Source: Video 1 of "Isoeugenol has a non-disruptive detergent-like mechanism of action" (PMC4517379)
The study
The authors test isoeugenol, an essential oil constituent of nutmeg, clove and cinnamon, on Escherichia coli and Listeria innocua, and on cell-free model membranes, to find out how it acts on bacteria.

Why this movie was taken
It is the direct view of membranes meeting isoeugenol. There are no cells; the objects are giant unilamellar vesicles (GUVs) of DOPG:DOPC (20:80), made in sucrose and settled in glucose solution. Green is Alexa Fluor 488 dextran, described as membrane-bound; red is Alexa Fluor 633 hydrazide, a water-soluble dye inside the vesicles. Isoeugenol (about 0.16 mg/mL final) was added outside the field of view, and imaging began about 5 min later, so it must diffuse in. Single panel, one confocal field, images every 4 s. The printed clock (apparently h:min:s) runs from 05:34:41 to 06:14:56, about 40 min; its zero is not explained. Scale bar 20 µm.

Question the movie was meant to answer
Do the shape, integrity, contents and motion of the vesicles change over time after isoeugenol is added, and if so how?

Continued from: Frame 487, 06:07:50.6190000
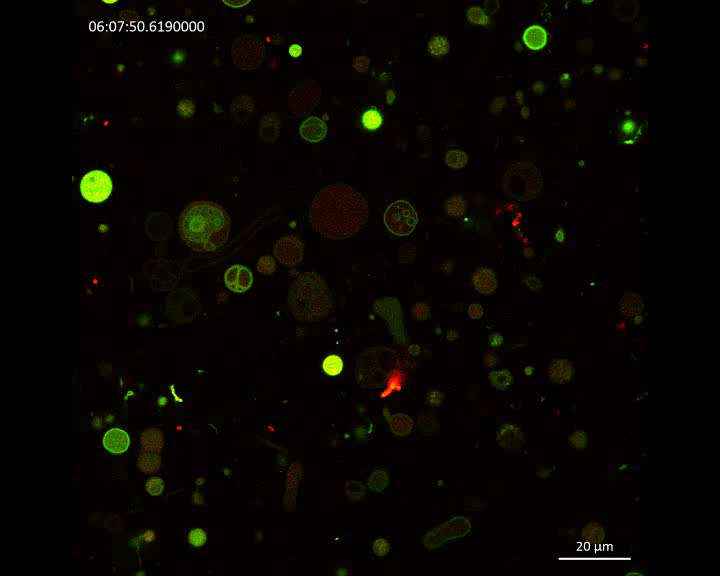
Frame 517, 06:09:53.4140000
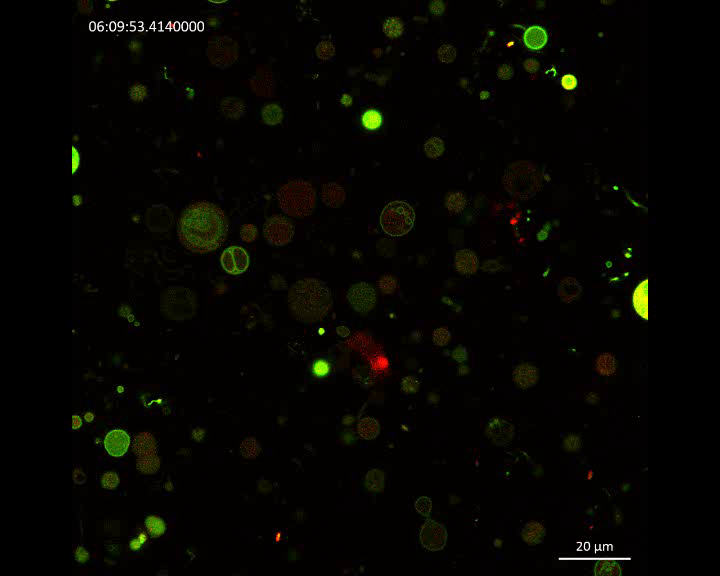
The bilayers now turn their excess area into arms and rounder compartments. The large flattened hydrazide-filled vesicle is round at 06:08:27, turns angular by 06:08:36 and is a three-armed star from about 06:08:40 to 06:08:48. Four seconds later one arm has become a separate section, about 7 by 6 µm, beside an oblong body of about 16 by 9.5 µm. The smaller vesicle therefore came from the large one rather than drifting in, although a thread too thin to see may still join them. The two end round, about 11 and 7 µm across, and their summed volume is close to that of the original 11.5 µm sphere, so no bulk loss of contents is evident.

A capsule-shaped vesicle, about 13 by 6 µm, gains a waist by 06:08:31 and by 06:09:12 is an unequal dumbbell, lobes about 7.5 and 5 µm across joined at a narrow neck. Modelling of closed bilayers gives dumbbells and three-armed stars from the area difference between leaflets, without proteins (PMC13108887). Isoeugenol entering one leaflet first could create that difference, but this is a guess.

The club-shaped vesicle becomes round, by retraction or by turning end-on. The multilamellar vesicle shows nested rings again, then a crescent, so its earlier disorder was partly rotation or focus. The double-walled tubule fades, while beaded threads trail from dense bodies.

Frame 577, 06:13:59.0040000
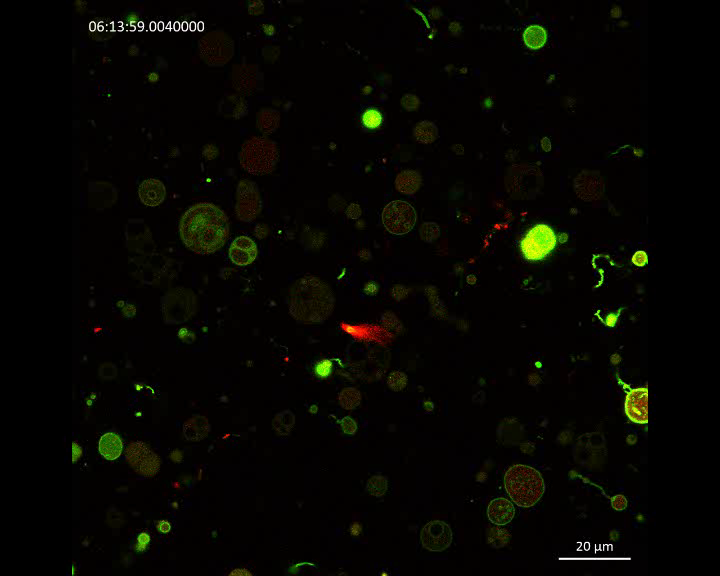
The outward budding proves reversible, and the excess bilayer folds inward instead. The dumbbell's neck widens into a bowling-pin shape by 06:10:36 and the vesicle is a plain tube by 06:10:56. At 06:11:03 to 06:11:07 it is a cup, bent around an open mouth, and by 06:11:11 it is round around an inner ring, ending about 9 µm across. The open cup between tube and ring shows that the ring is the outer membrane folded inward rather than one merely brought into focus; its nearly dye-free centre fits trapped outside medium. The lobes never separated, and the outward-to-inward switch takes about half a minute. Softer bilayer and a shifting area difference between its leaflets could drive it, with isoeugenol a plausible but unproven cause.

Other excess area is held in flexible, beaded threads. One string of beads spans about 16 µm, and by the end similar tails run from several vesicles and bright bodies. A chain on one small round vesicle shortens or leaves focus while the vesicle stays whole, so some threads are extensions of intact vesicles, not only remains.

The 11 and 7 µm hydrazide-filled vesicles travel as a pair, supporting a lasting connection between them. A large bright body shows inner compartments, so my "dense multilamellar lipid" label does not fit all such bodies.

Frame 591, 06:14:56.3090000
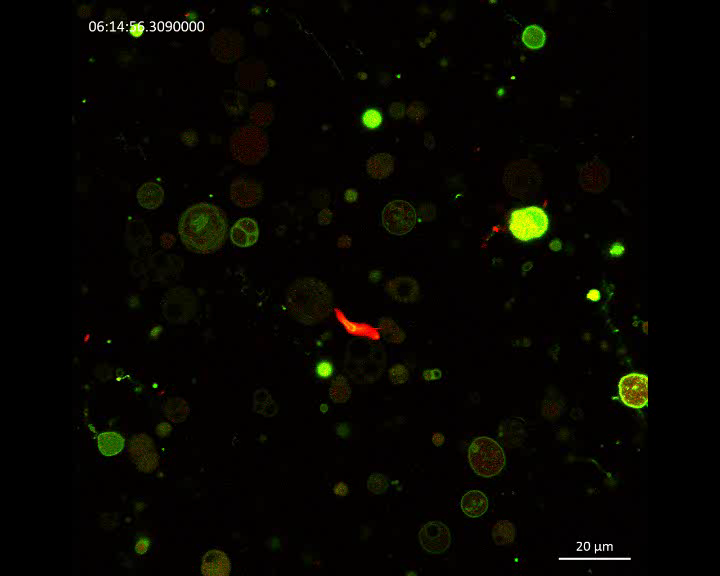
By the end of the recording, some membrane linked bodies while many outer barriers still held. At 06:14:07 a continuous, beaded thread, roughly 30 µm along its bends, joins two bright bodies, and a second thread reaches toward them from a large bright-rimmed vesicle. The bodies shift together until the thread fades by 06:14:56, probably from breakage or loss of focus. This supports some threads being tethers.

The 11 and 7 µm hydrazide-filled vesicles that came from the star stay side by side to the end, so a thin link between them remains possible. A different, bright-rimmed pair near the field's edge, about 12 and 7.5 µm, separates until a gap of about 3 µm opens, so their contact was loose. The larger of these shows a small inner vesicle at its wall on and off from about 06:14:15, probably moving through the focal plane.

Hydrazide has dimmed by a similar fraction in nearly every large lumen, and dextran has dimmed too, which suggests bleaching more than individual leaks. Over 40 minutes, widespread bending, budding, tubulation and infolding with much dye retained fits isoeugenol expanding and softening bilayers more than general lysis. Without an untreated control, osmotic shrinkage cannot be excluded.

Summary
A fluid, cell-free bilayer keeps its shape through the balance between its area, enclosed volume and tension. For about 14 minutes (05:34 to 05:48) most vesicles stayed round and hydrazide-filled, while currents, weak contacts and mobile inner vesicles moved them about. Spare area became visible in one outer membrane by 05:49:21 and in several by 05:51:52, as ovals and bulges. Isoeugenol inserting into the lipid and softening it would explain this, but osmotic water loss could too. From 05:53 to 06:14, bilayers formed lobes, chains, stars, tubes, beaded threads and inward folds, often reversibly.

Apparent losses were mostly remodelling. The host of the dye-free compartment became ragged at 05:53:27, but its lobes kept hydrazide; a dye-filled vesicle carrying its strand was round by 05:55:21, and a larger, pocketed vesicle lay there by 06:01:21. A vesicle that became three lobes by 05:56:35 was one sphere around a pocket by about 05:59:00. One dim vesicle became beaded threads by 05:55:58, and I cannot say whether it stayed closed.

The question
The movie answers partly. Shape clearly changes: compare the round vesicles at 05:34:41 and 05:44:39 with those elongated, budded and thread-bearing at 06:02:47. Integrity mostly persists; no clear burst of a large vesicle was seen. Contents are largely retained: deformed vesicles still hold hydrazide. In eight lumens tracked, hydrazide fell together to about 35–47% of its start by 06:06:53, and dextran fell as well, which suggests bleaching; a slow, general leak is not excluded. In motion, smaller vesicles drift throughout and inner membranes move, but I saw no change clearly separable from flow. Without an untreated control or measured isoeugenol arrival, the movie shows when the changes occur, not that isoeugenol causes them.

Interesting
First, outward shapes turned into inward ones. A dumbbell at 06:09:12 became a tube, an open cup at 06:11:07 and a sphere around an inner ring by 06:11:11, and the three-lobed chain did the same. Such changes need no rupture, and modelling of closed bilayers gives stars, chains and nested shapes from leaflet area difference (PMC13108887). The sequence is certain, the role of isoeugenol speculative. Repeating it at fixed osmolarity, with and without isoeugenol, while measuring bending stiffness and area by micropipette, would test it.

Second, a large flattened vesicle became a three-armed star at 06:08:40, and by 06:08:52 one arm was a separate 7 µm vesicle that stayed beside its parent. I am sure of the origin, unsure whether fission was complete. Bleaching the dye in one of the two would show whether their lumens are still connected.

Third, a bright-rimmed vesicle shows two inner chambers at 05:44:39, one inner ring at 05:50:47 and three chambers, meeting as in a foam, at 06:14:56. It can be followed throughout, but its chamber count changes within minutes, so rotation may explain part of this. Continuous z-stacks would distinguish rotation from division of chambers.

